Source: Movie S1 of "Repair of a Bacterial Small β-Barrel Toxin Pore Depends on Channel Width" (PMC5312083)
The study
The authors treat cultured human and mouse cells with two related bacterial toxins that form small pores in the plasma membrane, phobalysin (PhlyP, from Photobacterium damselae subsp. damselae) and Vibrio cholerae cytolysin, and compare how the cells respond to each.

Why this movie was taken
It follows live cells during exposure to PhlyP. The cells are HaCaT, a human keratinocyte line, loaded with the calcium probe Fluo-8 AM (green, brighter when calcium in the cell rises; the dye also makes the cell bodies visible). They are kept at 37°C on a heated microscope stage and filmed by fluorescence video microscopy. The first image shows untreated cells; the later images were taken every 5 s after injection of purified PhlyP at 100 ng/ml. There are 37 frames in a single panel, with no printed clock. A white scale bar is drawn at lower left, but its length is not given. No untreated control is shown alongside.

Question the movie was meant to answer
What happens, if anything, to the calcium signal and to the appearance of the cells after the toxin is added?

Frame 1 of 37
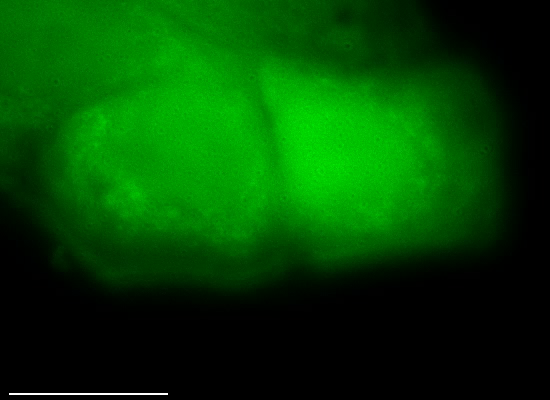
These HaCaT keratinocytes are at rest in a small epithelial island, keeping cytosolic calcium near 100 nM (a typical value from other cells) against a millimolar concentration outside. Plasma-membrane pumps and exchangers, and the pumps that fill the endoplasmic reticulum, hold that steep gradient, so even a small leak should register quickly. Esterases have trapped Fluo-8 in the cytosol, and it reports free calcium. PhlyP should assemble into small membrane pores that let calcium run down its gradient. The experiment asks whether calcium then rises, and whether the cells change shape or repair the membrane.

Before toxin, two keratinocytes lie pressed together along a narrow, dim contact, with neighbours adjoining on one side and cell-free substrate on the other. Their smooth signal fills the bodies and fades toward the free margins, where the cells probably thin into flat lamellae. Finer grains around the smooth central area of one cell, probably its nucleus, may be dye held in organelles. The cell at the island's end is brighter, but Fluo-8 is a single-wavelength dye, so greater thickness or dye loading could explain this as well as higher calcium. Each cell is therefore best compared with its own baseline. I see no blebs or ruptured edges, so the membranes look intact.

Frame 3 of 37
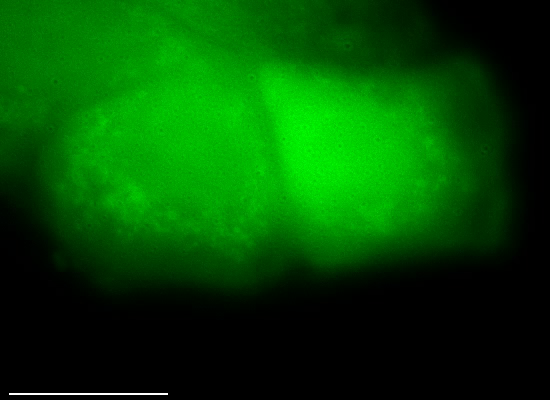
Cytosolic calcium may be starting to rise in both keratinocytes, but the change is small. Within roughly the first 10 s of toxin, Fluo-8 brightens a little through each cell body, over two successive frames and without a wave spreading from one edge. If this is calcium, the first PhlyP pores are probably leaking slightly more than the pumps can remove, since a few open pores could do this before most toxin has bound and assembled. Release from the endoplasmic reticulum could also contribute.

The evidence is weak, because focus also shifted after the injection: the thin free margins blur and the end cell's outer margin dims, while its grains sharpen, and a higher focal plane would favour the thick cell bodies. The contact looks softer for the same reason, so I would not read it as a loosening junction. The cells keep their outlines and their dye, with no clear blebs, so there is no sign of gross rupture.

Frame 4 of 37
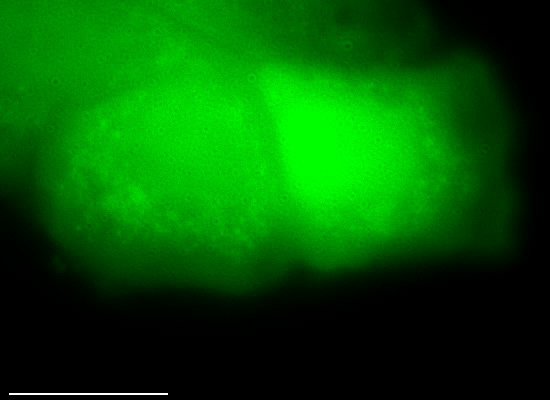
Cytosolic calcium is now more convincingly rising, about 15 s into toxin exposure. Fluo-8 brightens by about 15% in one 5 s step through the two keratinocytes and the adjoining neighbour. This third successive rise strengthens the earlier tentative reading, and agrees with the onset reported for PhlyP-treated HaCaT cells, around 12 s after toxin (PMC6669599). The thick region of the end cell beside the contact now saturates, which hides any further increase there.

PhlyP pores are probably accumulating across the exposed membranes, so that calcium entry outpaces the pumps; release from the endoplasmic reticulum could add to it. The similar proportional rise in all three cells gives no sign of one entry site or of a wave crossing the contact, though 5 s sampling could miss a fast one. The bright patch need not mark where the pores are, because thickness and dye loading favoured it from the start.

The organelle-like grains stand out less but remain about as distinct in themselves, as expected if cytosolic signal rises around them; a focus change alone would not easily do this. The cells keep their dye and outlines, with no clear blebs.

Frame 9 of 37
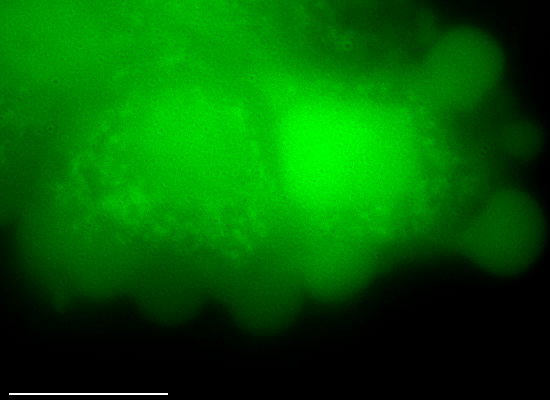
The keratinocytes are now blebbing, about 10 s after the clear calcium rise. The end cell's outer corners bulge first, at about 25 s, then both cells' free margins round into domes. The largest blebs expand quickly over 5-10 s and then slow, and none has retracted. The blebs are smooth and filled with Fluo-8 while the organelle-like grains stay behind, so cytosol is probably pushing out membrane that has detached from the actin cortex. Calcium could weaken that attachment through calpain or phospholipase C and raise pressure through myosin, while ion and water entry through PhlyP pores could swell the cells. The movie cannot separate these causes.

Fluo-8 peaks around 20-25 s, then falls modestly, so the saturated region shrinks and the grains stand out again. Calcium removal or early pore repair could explain this, but so could dye dilution by swelling, dye leakage or bleaching. The blebs keep their dye, so they have not burst.

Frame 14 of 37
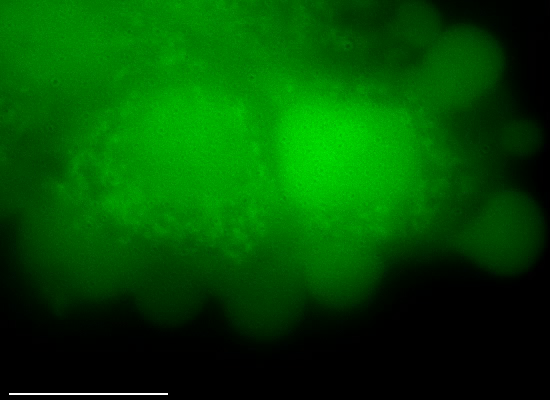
The keratinocytes have moved from rapid blebbing to slow remodelling, about 65 s into toxin exposure. The large corner blebs barely change. Some blebs on the free margin still expand slightly, and the one beneath the end cell becomes rounder. Another bleb fills out beside a corner bleb, so local separation of membrane from cortex, or swelling, has not stopped. In other cells, blebs often stall as pressure equalises and retract once an actomyosin cortex rebuilds beneath them. None retracts here, so any rebuilt cortex is not yet pulling them back.

Fluo-8 falls gradually in both cell bodies and the adjoining neighbour, and the end cell's saturated patch disappears. Pumps, or repair that reduces PhlyP leakage, could be lowering calcium, but dilution, dye leakage and bleaching remain possible, so the fall does not establish recovery. The blebs stay filled and no cell dims abruptly, which argues against gross rupture. The organelle-like grains remain behind in the cell bodies, as before.

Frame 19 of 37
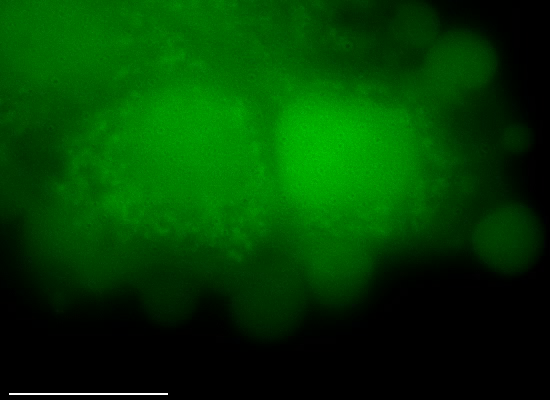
The keratinocytes are starting to draw some of their blebs back in, about 90 s into toxin exposure. The end cell's upper corner bleb shrinks and narrows at its base, the small bleb between the corners also shrinks, and several along the free margin become smaller. The change is gradual, over roughly 25 s, as would fit actomyosin rebuilding beneath detached membrane, although loss of water and ions could also shrink blebs. Dimming may exaggerate the shrinkage of the blurred ones, but the sharper corner blebs support a real change.

The lower corner bleb behaves differently: its broad neck fades and narrows until it looks almost like a separate sphere. It may be constricting toward shedding, which could remove pore-bearing membrane, but a thin or out-of-focus connection may remain.

Fluo-8 keeps falling smoothly in both cell bodies. The blebs still hold dye and the organelle-like grains barely move, so I see no sudden rupture or collapse; whether calcium has recovered remains unresolved.

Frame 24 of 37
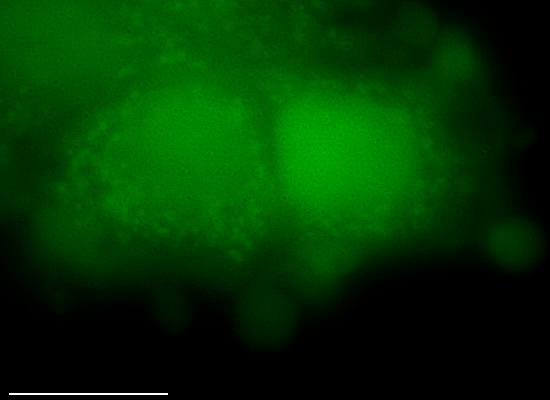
The keratinocytes are now retracting most of their blebs, about 115 s into toxin exposure. The end cell's upper corner bleb shrinks steadily and sinks toward the cell edge, and the dome beneath this cell flattens into a tapered bulge. This sustained retraction fits contractile cortex rebuilding under the bleb membrane better than the previous interval did, although falling pressure or volume loss could contribute.

Other blebs narrow where they join the cell instead. The lower corner bleb and the large one near the contact shrink while staying round, and their cell-facing sides recede as their far edges hold or move slightly outward. The smaller bleb on the neighbouring cell loses almost half its width while its tip reaches further out. The small bleb between the corners dwindles to a faint knob that shifts back and forth between frames. Their necks are probably constricting, and the mobile knob may hang by a thin tether. Shrinkage could mean that cytosol still drains back through a neck; a sealed vesicle would have to lose water. Shedding therefore remains unproven.

Fluo-8 dims slowly in bodies and blebs alike, consistent with falling calcium or with dye loss or bleaching. The cell bodies and organelle-like grains hold their positions, so there is still no collapse.

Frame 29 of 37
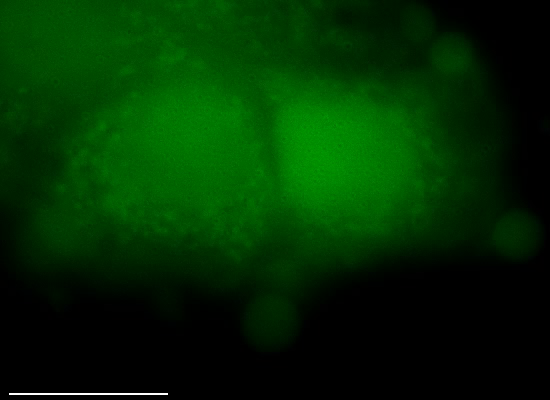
The end cell has probably shed a small piece of blebbed membrane between about 130 and 140 s into toxin exposure. The small knob between its corners swings in and out at the cell edge for several frames, is gone at 135 s, and a faint compact particle lies clear of the cell, level with its old position, at 140 s. Thermal or flow-driven swinging on a thin tether that then breaks would explain this, although passing debris cannot be excluded and its link to pore removal is unknown.

Elsewhere the cells resorb membrane. The dome beneath the end cell flattens into the margin, the bleb beside the upper corner bleb shrinks, and the smaller one on the neighbouring cell nearly disappears. This fits cortical actomyosin pulling membrane back, with volume loss still possible.

Three larger blebs persist as spheres. The upper corner bleb stops sinking and shifts outward as a rounder, dimmer sphere. The lower corner bleb also shifts outward, then along the cell edge, without the cell body following, so a loose tether probably holds it. Both corner spheres lose about a fifth or more of their signal within 10 s, against 6% in the cell body; moving away from overlapping cell signal may explain part of this. The sphere near the contact shrinks slightly.

The cell bodies stay in place and dim slowly, so calcium recovery remains unproven.

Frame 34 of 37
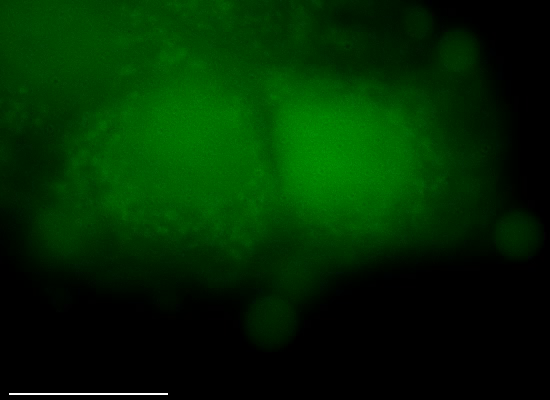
The keratinocytes have largely settled by about 165 s into toxin exposure. The neighbouring cell's free corner still draws inward, its smallest blebs fade, and the bleb beside the end cell's upper corner bleb keeps shrinking, so the slow retraction continues, with rebuilt cortical actomyosin still the likeliest cause. The probable shed particle leaves the field by 150 s, as something no longer held by the cell would.

The larger blebs remain as spheres. The lower corner bleb wobbles, first toward the cell and then back out, and ends near where it started while the cell body stays still. This supports a flexible, unseen tether, although adhesion to the cell edge or substrate could also hold it. The sphere near the contact shrinks slightly in place, and the faint cell-side patch shifts toward the end cell, so that patch may be a separate low bulge rather than a neck. The upper corner bleb keeps its size and only shifts slightly, so its retraction remains stalled. None of these three is shed.

Fluo-8 dims slightly further in bodies and blebs, with no second rise. Calcium entry is probably no longer gaining on removal, but dye loss or bleaching could hide continued leakage.

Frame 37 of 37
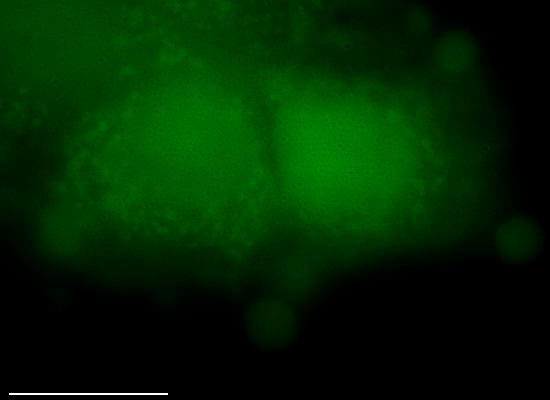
The keratinocytes end the movie, about 180 s into toxin exposure, nearly settled but not back to their starting shape. Slow retraction continues at the neighbouring cell's free corner, which pulls in slightly and looks more compact, and the bleb beside the upper corner bleb becomes smaller still. The end cell's two corner spheres and the sphere near the contact nearly keep their size and dye. The lower one slips a little further along the cell edge, and the other two only jitter, so all three probably remain tethered or adherent. None is shed in this last interval; the earlier small particle remains the only probable shedding.

Fluo-8 dims a little further and does not rise again. Over the whole movie, PhlyP is followed by a calcium signal that rises within 15-25 s, then by blebbing, and then by partial bleb retraction without gross rupture. This order fits calcium helping to trigger blebbing, but does not prove it. The lasting spheres suggest incomplete cortical recovery, and neither pore closure nor a return to resting calcium can be shown from this dye alone.

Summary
HaCaT keratinocytes keep cytosolic calcium far below the level outside, so even small PhlyP pores should let it rush in. Fluo-8 begins to brighten within about 10 s of toxin, is clearly brighter in all visible cells by 15 s and peaks at about 20-25 s, probably as entry outpaces the pumps.

The cells start blebbing at about 25 s. Smooth, dye-filled domes spread along the free margins by 40 s, probably as cytosol pushes out membrane detached from the actin cortex. Calcium-driven cortex weakening, myosin contraction and swelling could each contribute.

Bleb growth slows by 65 s. Between about 70 and 90 s many blebs begin to shrink or flatten, which fits a rebuilt actomyosin cortex pulling membrane back, although volume loss could help. Three larger blebs become spheres that persist to 180 s. One small bleb dwindles to a mobile knob and probably breaks off at about 135 s.

Fluo-8 falls from its peak to the end and finishes at about 60% of its starting level in both cell bodies. The bodies stay in place and keep dye, so neither cell grossly ruptures.

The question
After toxin, Fluo-8 rises quickly and transiently, and the keratinocytes bleb, then partly recover their outline. The movie answers the question partly. The early rise is convincing (frames 1 to 4), although a focus shift affects its size, and its timing agrees with published work (onset around 12 s, PMC6669599). The blebs are unmistakable (frames 9 to 19), as are partial retraction and lasting spheres (frames 29 and 37).

What the later dimming means is unclear. The end cell is already dimmer at frame 19 than before toxin, so dye loss, dilution or bleaching probably adds to any fall in calcium. PhlyP lets propidium iodide into cells (PMC6669599), so loss of a small dye is plausible. Recovery and pore closure are not shown. Without an untreated or calcium-free control, the movie also cannot prove that PhlyP caused each change or that calcium triggers blebbing.

In the companion movie, cells given the myosin inhibitor blebbistatin bleb later, from about 45-60 s, and keep broad bulges without forming the detached-looking spheres seen here. This supports a role for myosin, but the toxin preparation, dose and cells differ.

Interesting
1. Bleb fates diverge within one cell: some flatten, three blebs across the two cells remain spheres, and one small bleb probably detaches. Persistent spheres may lack a rebuilt cortex or be pinching off with damaged membrane. Later work describes blebbing as dispensable for repair after PhlyP (PMC6669599), so shedding need not be how these cells reseal. I am confident that the fates differ, fairly confident of the one detachment, and unsure of the cause. Labelled actin, a membrane dye and photobleaching of one sphere would show whether a cortex and an open neck remain.

2. The organelle-like grains and the probable nucleus stand out more as the surrounding cytosol dims below baseline; the grains dim too, but less. Cytosolic dye may leak or be diluted while enclosed dye is better kept. I am moderately sure of the contrast change, but focus contributes. A calcium-insensitive dye with a ratiometric calcium sensor, plus unexposed cells, would separate these causes.

3. Clear blebs appear mainly at free margins, not along the contact. Junctional actin may hold membrane there, or toxin may reach it less. My confidence is low, because blebs over the cell body would be hard to see. Confocal stacks with labelled PhlyP, with and without disrupted junctions, could test this.

